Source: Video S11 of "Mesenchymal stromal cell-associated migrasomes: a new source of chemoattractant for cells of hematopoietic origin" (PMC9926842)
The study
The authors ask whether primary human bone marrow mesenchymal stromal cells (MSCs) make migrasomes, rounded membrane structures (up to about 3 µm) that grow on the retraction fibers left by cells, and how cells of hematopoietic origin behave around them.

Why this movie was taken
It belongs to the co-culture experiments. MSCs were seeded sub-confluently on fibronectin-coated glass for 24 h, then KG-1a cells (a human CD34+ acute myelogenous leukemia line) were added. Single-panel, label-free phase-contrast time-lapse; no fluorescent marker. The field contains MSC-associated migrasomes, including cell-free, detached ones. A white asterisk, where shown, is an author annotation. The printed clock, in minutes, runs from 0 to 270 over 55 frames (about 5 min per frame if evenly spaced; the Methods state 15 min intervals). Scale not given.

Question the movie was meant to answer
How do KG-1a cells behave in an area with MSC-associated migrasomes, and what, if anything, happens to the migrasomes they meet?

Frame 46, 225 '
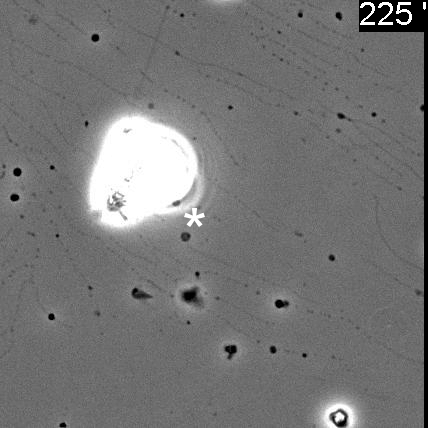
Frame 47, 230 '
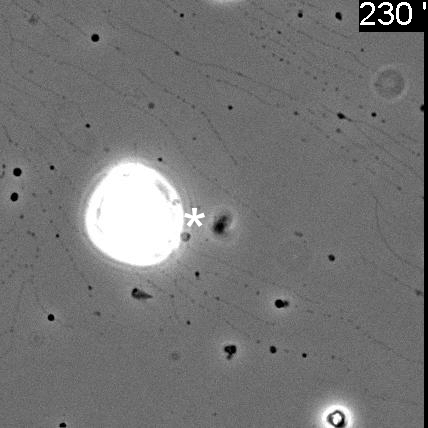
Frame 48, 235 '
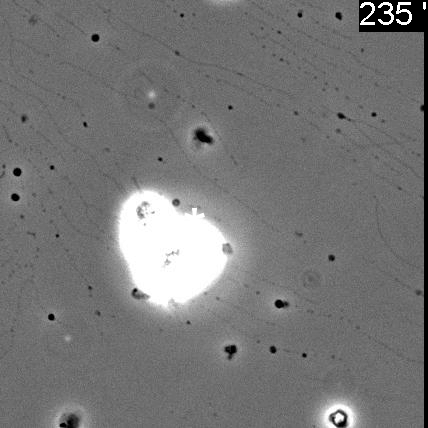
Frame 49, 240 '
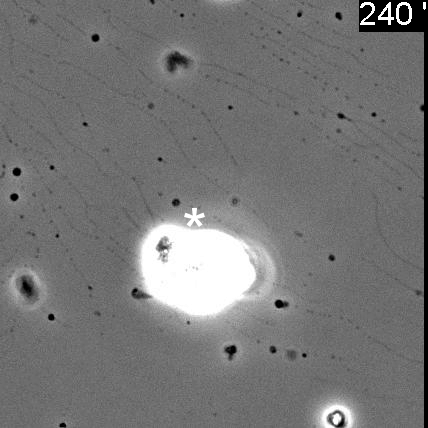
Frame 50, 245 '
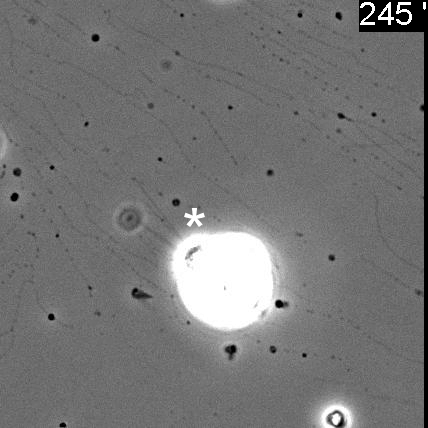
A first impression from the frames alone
One of two neighbouring migrasome-like bodies is removed while the other survives contact with the same cell. Seen: the nearer, dense body is overlapped at 225-230 min and reappears round and in place from 235. The ring-like second body touches the cell at 230, is hidden from 235, and its site is bare by 255. Both had been stable for over 220 min. Inference: removal depends on the deposit's state or anchorage, or on which part of the cell touches it. The ring-like body may expose inner-leaflet lipid or be weakly tethered. A broader count along the cell's path (about four of 13 lost, against one of 37 never crossed) supports contact-linked loss, but this is one cell.

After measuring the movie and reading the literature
One of two debris spheres vanishes under leukemia cell
A leukemia cell crawling over two neighbouring membrane spheres left one in place and removed the other, but this is a single pair, and across the 13 bodies that the cell crossed (4 lost) the look of a body before contact did not predict which were lost.

First, what could not be tested: membrane state, lipid exposure, tethering and uptake all need labels that this movie lacks, and the image of Fig. S7 could not be displayed. The pair is one event under one cell.

A KG-1a leukemia cell crawls over glass carrying stromal-cell migrasomes. The first reader saw that of two neighbours a ring-like body was removed and a dense one spared, and proposed that state, anchorage or the touching part of the cell decides.

The observation holds. Both bodies were steady for about 225 minutes with roughly a pixel of drift. The dense one was covered in frames 46-48 and kept its place, size and contrast. The ring was touched in frame 47 and its site was bare from 52, even with the cell gone. Along the path 4 of 13 re-exposed bodies were lost, against none of about 22 never crossed.

The state reading is not supported. Over those 13 bodies, neither contrast, ring-likeness nor size before contact separated lost from kept (p=0.26, 1.0, 0.60). A body at (149,105) paled abruptly, was then covered, and stayed; a dense dot at (197,275) left its site. In S10 bodies of both looks were removed, and in S8 pale bodies persist on the glass. Four losses give little power, however, and the only resolved ring was lost, so a ring effect is not excluded.

Contact geometry is a possible confound and no more. The ring lay up to 33 pixels inside the cell outline for five frames, the dense body 14 for three. Depth was borderline across the 13 (p=0.050), but time covered was not associated (p=0.75), and deeply covered bodies at (160,160) and (176,52) stayed. The outline is a saturated halo.

Uptake is not shown. In frame 48 a flat grey body of ring-like size rides the advancing rim, 43 pixels from the ring's site. It may be the ring being carried, or debris or a membrane fold, both seen in this movie. A new body appears in the cell's wake here and in S10, origin untracked.

The paper already reports absorption in this movie, and a review lists engulfment and adhesion without engulfment as known fates. What is left is a small count, 9 of 13 crossed bodies spared, and a caution that disappearance under a phase halo does not prove uptake. Two-colour membrane labels, z-stacks and faster sampling over many contacts would decide.

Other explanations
1. State decides (ring is leaky, lipid-exposing or weakly tethered): about 15%. For: 1 of 1 resolved ring was lost; the source reads pale bodies as having lost integrity. Against: ratio p=1.0 over 13 bodies; paled (149,105) stayed, though it is too small to be called a ring; dense bodies lost here and in S10. Lipid exposure and tethering cannot be tested without markers.
2. Which part of the cell touches, or how deeply: about 35%, overlaps with the main explanation. For: depth p=0.050. Against: covered frames p=0.75; deep survivors.
3. Mode of loss, displacement: about 50%. For: frame-48 rim body is flat (0.70/0.70) like the ring in 47 (0.62/0.67), unlike the dense body at the rim (0.48/0.64); new dark body in this cell's wake and a grey one in S10's wake. Against: floaters in many frames, rim folds and protrusions, 5-min gaps; bodies could not be linked by track.
4. Mode of loss, true uptake (authors' reading): about 45%. For: bare sites here and in S10. Against: no label or z-stack; nothing can be seen inside the saturated cell.
5. Spontaneous coincident loss: about 3%; 0 of about 22 uncrossed sites emptied, though (17,172) paled at frame 50.
6. Halo or focus artefact: under 2%; the site stays bare in frames 53-55.

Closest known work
Nearest: PMC9926842 (source, opened: passages and Fig. 5): absorption of cell-free migrasomes in this same movie, and the pale state. Left over: the count of spared bodies (9 of 13) and the lack of a detectable link between state and loss. PMC11473597 (opened, passages): detached migrasomes may be engulfed, or adhere without being engulfed, so mixed outcomes are known; no pair under one cell in passages read. PMC8026638 (opened, passages): intact migrasomes engulfed; purified ones leaky; no fate-by-state comparison in passages read. PMC9023195 (opened, passages): uptake or rupture; interaction mechanism unclear. Searches for state-selective engulfment gave no direct match; they cover titles and abstracts only.

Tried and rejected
Drift as cause: rejected. Halo hiding the ring: rejected. State predicts loss: no association over 13 bodies. My own first idea, covered time predicts loss: failed (p=0.75); depth alone is borderline (p=0.050), one of five measures tried and uncorrected. Template search for the ring elsewhere at frames 53-55: no relocated ring identified; the strong matches are pre-existing bodies and the best other is 0.76. Rim-body detector: missed the visible frame-48 body, so its blanks do not count. Linking free bodies of frames 49-51 to the ring: not accepted, sizes and contrasts differ and floaters are common. Fig. S7 image: not displayable.

